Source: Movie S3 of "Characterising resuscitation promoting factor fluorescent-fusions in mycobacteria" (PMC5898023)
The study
Resuscitation promoting factors (Rpfs) are enzymes that cut peptidoglycan and can wake dormant mycobacteria. The authors fuse each of the five Mycobacterium tuberculosis Rpfs (A to E) to EGFP or mCherry, produce them in the fast-growing, non-pathogenic M. smegmatis mc2 155, and test where the fusions are and whether they work.

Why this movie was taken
It is the live-imaging example for the mCherry set. mCherry was chosen because it has no cysteines and should fold outside the cytoplasm. Cells carry a replicative plasmid with a tetracycline-inducible RpfE-mCherry fusion; they were induced before loading and kept in inducer. They grow in a microfluidic chamber under continuous flow of minimal medium at 37 °C. Red is RpfE-mCherry. Single panel, widefield, 63x objective; the Methods give one image every 15 min. No clock or scale bar is visible in the two frames seen. The caption names both RpfE-mCherry and RpfE-EGFP; the red signal fits mCherry.

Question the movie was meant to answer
Where in the cell is the RpfE-mCherry signal, and does its distribution change as cells grow and divide?

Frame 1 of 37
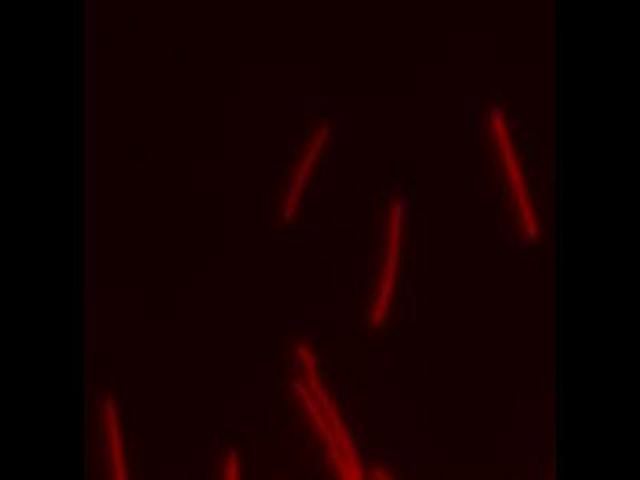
These rod-shaped *M. smegmatis* cells are already producing RpfE-mCherry before their growth is followed, since the inducer was added before loading. From other work, mycobacteria elongate by inserting new envelope near their poles, usually faster at the old pole. They then build a septum, and hydrolases must cut its peptidoglycan before the daughters can part. Rpfs are lytic enzymes of this kind, and RpfE has been reported to bind the septal hydrolase RipA. RpfE normally carries a signal peptide for export, so the fusion could gather at septa or poles, spread through the envelope, or partly remain in the cytoplasm. The movie tests which of these holds through growth and division.

At the start, RpfE-mCherry fills the separate rods along nearly their whole length, with no convincing septal band or polar cap. The rods are too thin for widefield to tell envelope from cytoplasm, and mCherry cleaved from RpfE would glow just the same. The upper, shorter cell is dimmer than its neighbours, probably because plasmid copy number or induction varies between cells. The two cells lying side by side look brightest where their light adds together, so that is not evidence of local enrichment. Growth cannot yet be judged from one frame.

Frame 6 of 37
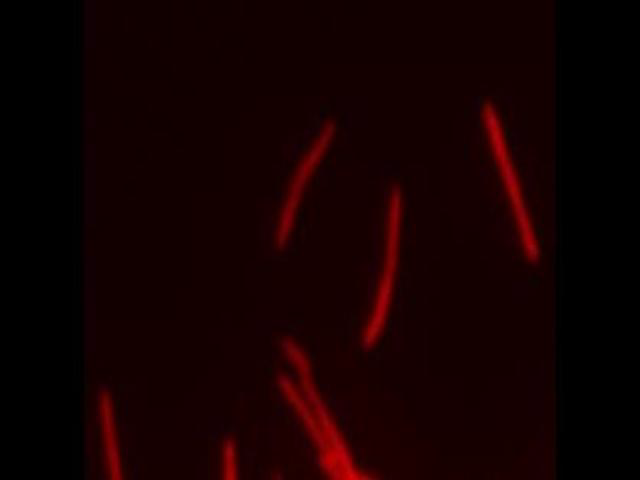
The rods are growing, and RpfE-mCherry production is keeping up with the added volume. The three isolated cells lengthen gradually by about a quarter to a third over five intervals, roughly 75 min at the stated imaging rate, and none visibly divides. At that pace, doubling would take roughly three to four hours. From other work, this growth comes from new envelope at the poles, but the cells shift together between frames, so I cannot say which pole contributed more.

The rods also brighten by about a third instead of diluting, including the initially dim one. Continued induction and mCherry maturation probably outpace growth, though sharper focus could add a little. RpfE-mCherry still extends along the whole rod with no convincing septal band. One half of the central cell is brighter, but that is a broad gradient rather than a polar cap. In the crowded group, two neighbours come apart over a longer stretch behind their free ends, probably because elongating cells push on each other; its brightest spot lies where cells overlap.

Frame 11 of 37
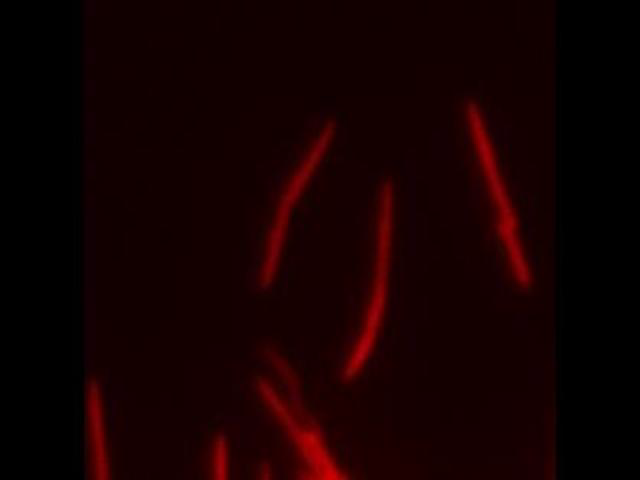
The right-hand isolated cell now appears to be separating into two daughters. It is smooth at first, bends slightly about 45 min into this interval, and one frame later shows a sideways step where two ends begin to slide past each other. The membrane septum probably closed earlier, unseen with this label. From other work, RipA-type hydrolases help open the septal wall, and in *M. smegmatis* the final break is mechanical and takes about 10 ms (PMC4999543), so it would fall between two frames here; continued growth would push the freed ends past one another. The step divides the rod roughly two to one, so the daughters look unequal, as is common in mycobacteria.

RpfE-mCherry shows no convincing septal band before the step. The junction brightens only once the ends overlap, so added light explains it without enrichment.

The other two isolated cells lengthen by about a quarter to a third without dividing. The left one bends more sharply near its middle, possibly at a future division site. In the crowded group, one cell loses about half its RpfE-mCherry signal while its neighbours hold theirs. It does not look wider as it dims, which argues against simple loss of focus; the cell may be leaking its contents or dying, although this label cannot tell.

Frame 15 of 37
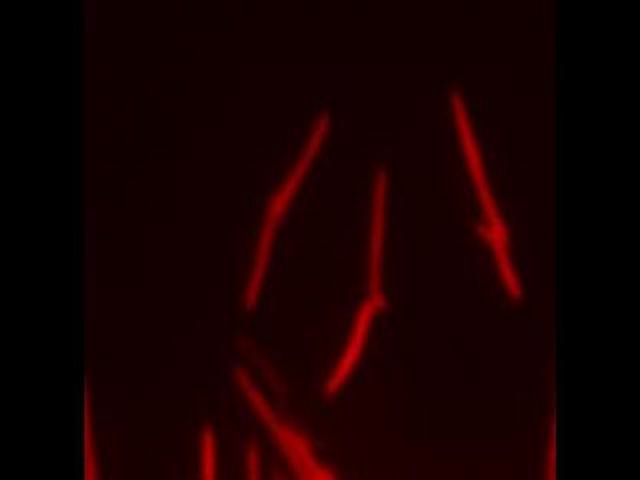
The central cell now appears to be separating into two daughters, as the right-hand cell did earlier. Its smooth curve becomes an angle within about 15 min, the angle sharpens, and by about 45 min one daughter's end juts past the other. From other work, the wall ring around the septum breaks on one side first, leaving a hinge, so freed *M. smegmatis* daughters often form a V (PMC4999543); a hinge here could explain bending before the ends slip apart. These daughters are closer to equal in length.

RpfE-mCherry shows no convincing septal band before the step. Instead, its earlier broad gradient now looks like a difference between two daughters, one brighter right up to the junction. A closed septum would stop the pools mixing, so the halves may already have been separate, though a tilt in focus could contribute.

In the right-hand pair, the freed end pushes farther out sideways, strengthening the case for separation. The left cell lengthens by a little under a fifth, and its bend gains a slight shoulder, perhaps the start of its own separation. RpfE-mCherry at that bend becomes up to about a third brighter than the rod on either side while the rod widens slightly there. Two ends beginning to overlap would explain this, but local enrichment at the site is not excluded.

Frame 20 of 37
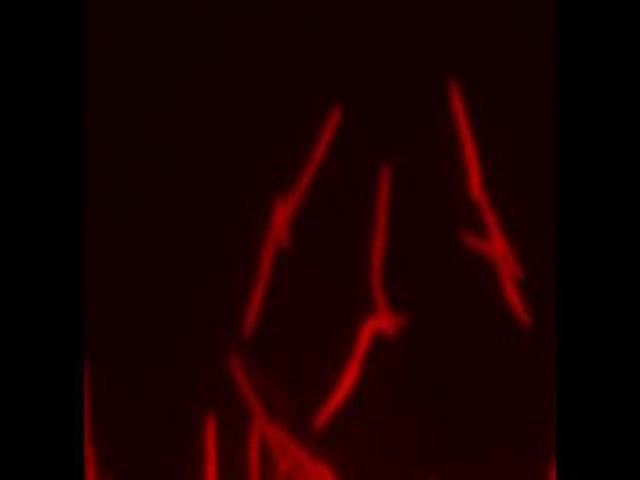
The left cell now also appears to be separating, so all three isolated founders have apparently divided. Its shoulder grows gradually, and by about an hour two ends project past each other, leaving roughly equal daughters. RpfE-mCherry at the shoulder was already brighter than the rest of the rod when this interval began; the site also keeps widening, so overlap explains it best, but this separation is weaker evidence against a septal band than the other two.

The earlier pairs keep elongating while attached or pressed together. In the right-hand pair, the lower daughter's sideways end more or less doubles in exposed length, and the upper daughter's end emerges on the opposite side. Growth near these new poles probably contributes, though sliding driven by growth elsewhere could also lengthen the overlap. The exposed ends carry RpfE-mCherry without a bright cap, arguing against strong new-pole enrichment.

The central daughters stay unequal in brightness despite a brief focus change, which favours separate pools over tilt. The right-hand upper daughter develops a bend near its middle, perhaps a future division site or simply buckling. In the crowded group, the fading cell dims to a faint trace while its neighbours stay bright, more like a cell that has lost its fluorescent contents than one whose signal is diluted by growth.

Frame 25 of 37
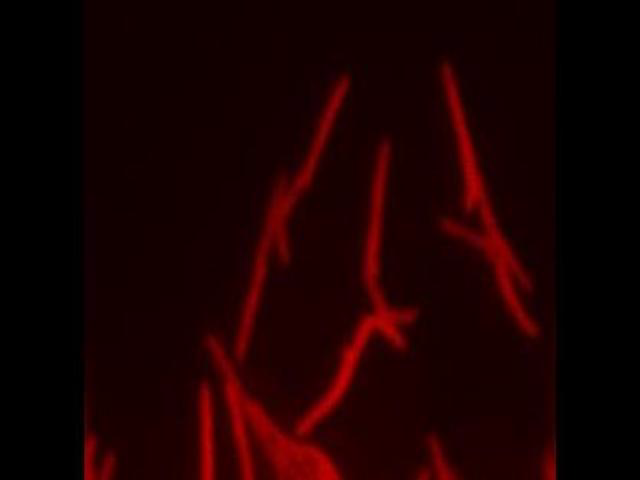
The second round of division begins. The right-hand pair's upper daughter was the longer product of an unequal first division, and it now appears to be separating. Its bend becomes a small notch by about 30 min, then one end projects beside the other, so that bend marked a division site rather than simple buckling. This comes roughly three hours after the first separation, at the fast end of the three to four hours suggested by early growth. Its shorter sister shows no separation, as expected if the longer daughter began closer to division size.

The central pair's brighter daughter gains a shoulder late in the interval, and the left upper daughter a kink, perhaps their own separations starting.

In the left and central pairs, the overlapping ends lengthen while the outer ends also move apart. Sliding alone would draw the outer ends together, so the cells must be elongating, possibly at both poles.

RpfE-mCherry still extends along each rod, without a convincing septal band or polar cap even at these exposed ends.

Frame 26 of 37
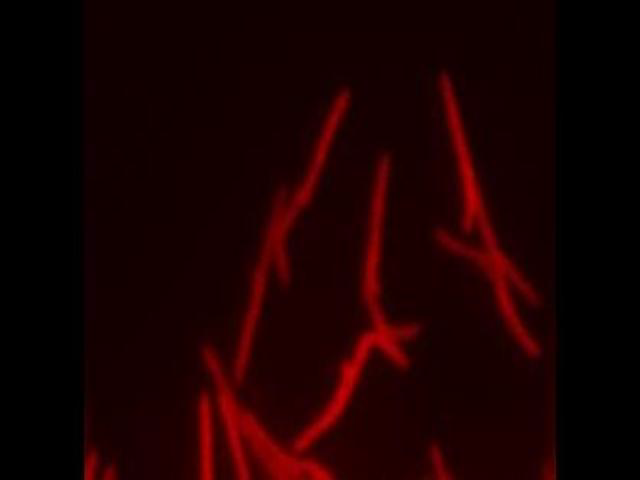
The central pair's brighter daughter now probably starts to separate into two cells. The shoulder on its side sharpens into a small protruding end within this interval, about 15 min, as expected if a septal wall has given way and one new pole is slipping past its sister. This is the same sequence as in the earlier separations, and it would make this the second founder lineage to enter a second round of division. Its dimmer sister shows no comparable step, so the two sisters are not synchronous.

In the right-hand group, the recently freed end projects a little farther beside its sister, supporting the separation noted there. Both ends of the sideways daughter also extend slightly, consistent with continued growth. The left upper daughter keeps its kink without a clear gap.

RpfE-mCherry still fills the rods. The signal is strong beside the new protrusion, but two cells probably overlap there, so this does not show recruitment to the division site.

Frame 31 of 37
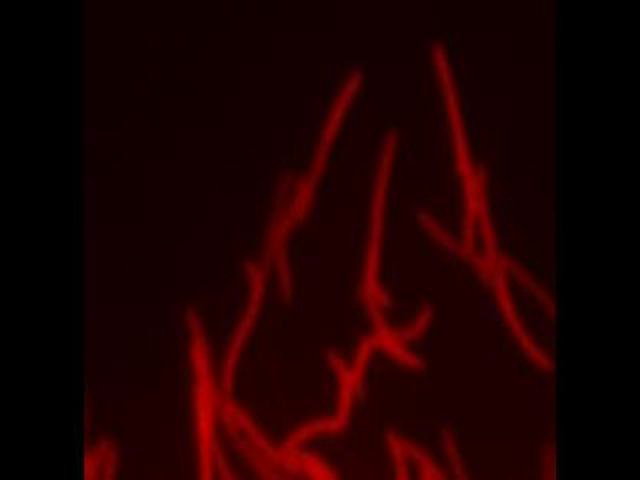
The second round of division has now reached all three founder lineages, and five of the six first-round daughters appear to have separated or begun to. The central brighter daughter's protrusion lengthens into a clear side arm while its partner's end emerges on the opposite side, confirming that separation. Its dimmer sister follows about 30 to 45 min later with a similar notch. The left lower daughter goes from smooth to stepped within roughly 45 min, and the upper one's kink becomes overlapping ends. The right-hand group's shorter, sideways daughter elongates, and its two halves are about two rod widths out of line by the end, perhaps the start of its own, later separation; a small starting size would explain the delay.

Below the central side arm, the newly separated cell folds into a sharp elbow. Its far end meets the crowded group, so growth against that obstacle probably buckles it; a further division site seems less likely so soon. The left lower cell's bowing near the same group fits compression too.

RpfE-mCherry remains spread along each rod, with no cap on the exposed ends. The central dimmer daughter is the one hint of septal signal: a small spot about a fifth brighter than the rod beside it appears one frame before its notch. It could mark brief enrichment or ends already overlapping by less than the microscope can resolve.

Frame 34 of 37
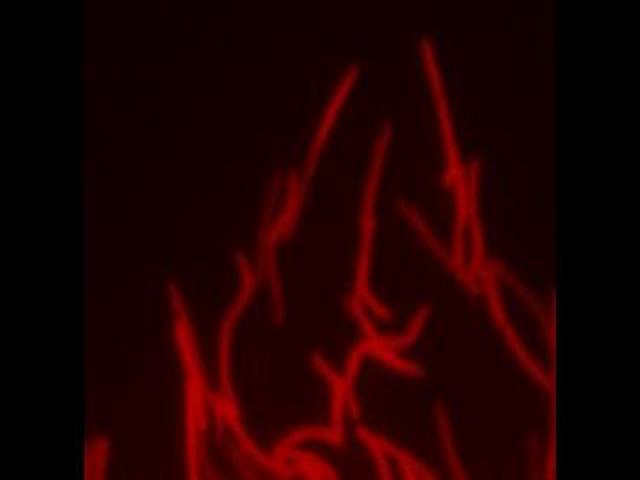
One lineage probably enters a third round of division. In the right-hand group, the upper cell freed in the second round is smooth at first, then shows a small notch about 30 min in that persists. This comes a little under three hours after its previous separation, and the site again divides it unequally.

The central dimmer daughter's notch lengthens into a side arm, confirming its separation. The right-hand sideways daughter has probably divided too: its two halves now run more than two rod widths out of line where it passes its neighbours, and an end projects there, though the crossing hides the break itself. That would complete the second round, this shorter sister separating two hours or more after the longer one.

The left lower cell bows further, while a short end emerges where it meets the crowded group, so growing ends are probably slipping past each other, although a division there is possible. The central elbow persists and the arm beyond it curves more, still fitting compression.

RpfE-mCherry extends into the lengthening ends without a cap, and no septal band precedes the new notch. At the end, the central group's upper cell gains a small spot about a fifth brighter than the rod around it, partway along, with no widening or step there yet. It could be an early division site with some enrichment, or overlap too small to see.

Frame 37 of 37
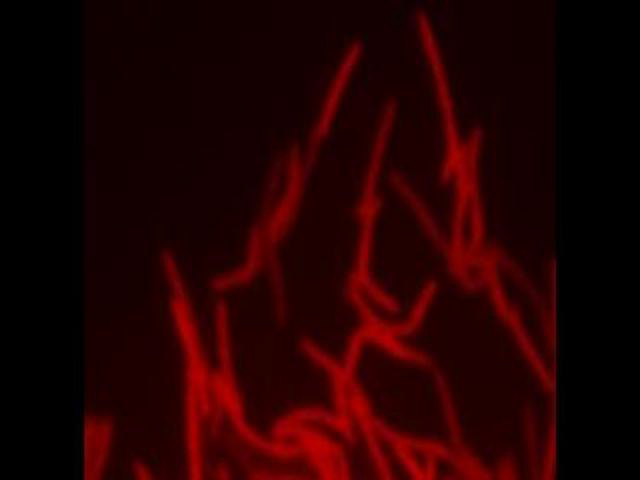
The third round of division spreads, and one separation is abrupt. The bowed left lower cell sharpens into a corner over about 30 min and dims at its point; then a dark gap opens there within one 15 min interval and the two ends swing apart. The bow therefore held a division site, and bending stress probably helped tear an already weakened septal wall. In the right-hand group, the earlier notch lengthens into a projecting end, confirming that separation. The central upper cell develops small ends on both sides. The left upper cell gains a step in brightness and the right lower cell a shoulder, possibly two more divisions starting. At the central elbow, a short tip seems to reach past the bend, so that fold may be dividing as well, though crossing neighbours make this uncertain.

RpfE-mCherry shows no bright band at the left corner, where the signal falls before the gap opens, and no caps on the ends it frees. The central spot is different: it stays at single-rod width for the first 15 min, then widens into the new ends. Unresolved overlap probably explains it, though septal enrichment is possible. Overall, RpfE-mCherry stays spread along the rods through growth and division, which does not settle whether it lies in the envelope or cytoplasm.

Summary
*M. smegmatis* rods elongate while producing RpfE-mCherry, then close a septum and cut its wall so that the daughters part. From other work, growth is polar, hydrolases such as RipA open the septum, and the final break is mechanical and lasts about 10 ms (PMC4999543). This label shows none of these directly, only the resulting shapes.

Times assume one image every 15 min. Over the first 75 min, three isolated founders lengthen by about a quarter to a third and brighten by about a third, so fusion accumulation probably outpaces dilution. They appear to separate at about 2.25 h (right), 3.25 h (central) and 4–4.5 h (left). New ends slip past each other and lengthen into side arms. A second round begins at about 5.25 h and reaches all three lineages by about 7 h, without synchrony between sisters. A third begins at about 8 h; near the end, one bowed cell parts abruptly within one interval. One crowded cell fades to a trace by about 4.75 h while its neighbours stay bright, probably losing its contents. By 9 h the lineages form a branched-looking tangle of overlapping cells, some buckled against neighbours. RpfE-mCherry remains along the other rods throughout.

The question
The movie answers this partly. RpfE-mCherry extends along nearly the whole rod at the start (frame 1) and remains so through growth and repeated divisions (frames 11, 25, 31 and 37). Freed ends carry no polar cap, and no strong septal band appears, so I see no large redistribution with the cell cycle. The paper's RpfE-EGFP movie also shows signal along the rods, whereas its RpfB-EGFP movie has foci about twice as bright as the rest of the cell; no isolated rod here shows such foci. Three sites brighten by about a fifth to a third before two ends can be seen (left near frames 13–15, central near frame 27 and frames 34–35). Unresolved overlap would explain these, but brief, modest septal enrichment remains possible. Widefield cannot separate envelope from cytoplasm, a bright diffuse pool could hide a small septal fraction, and free mCherry cleaved from RpfE would look the same.

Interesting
Bends or shoulders often precede separation at the same site (frames 11 to 15, 25 to 31, 34 to 37). A partly cut septum may act as a hinge, with bending stress finishing the break; hinged V-shaped pairs are known in this species (PMC4999543). I am moderately confident, because buckling also bends cells. Faster imaging with a membrane dye, in channels of different confinement and with RipA depleted, would test this.

The right founder divides about two to one; its longer daughter separates roughly three hours later, the shorter one probably after more than five. In other work on *M. smegmatis* grown on glycerol, cells born small take longer to divide (PMC5506092), but which pole is inherited could also matter. Confidence is low with one lineage. Tracking many cells with a septum marker and pulse-labelled old wall would distinguish these.

The central founder's two halves differ in brightness before visible separation, and the daughters stay unequal (frames 15 to 20). The septum may isolate the pools early, after which plasmid number or expression differs. Confidence is low to moderate, since focus contributes. Photobleaching one half would test exchange, and a chromosomal copy would test plasmid effects.

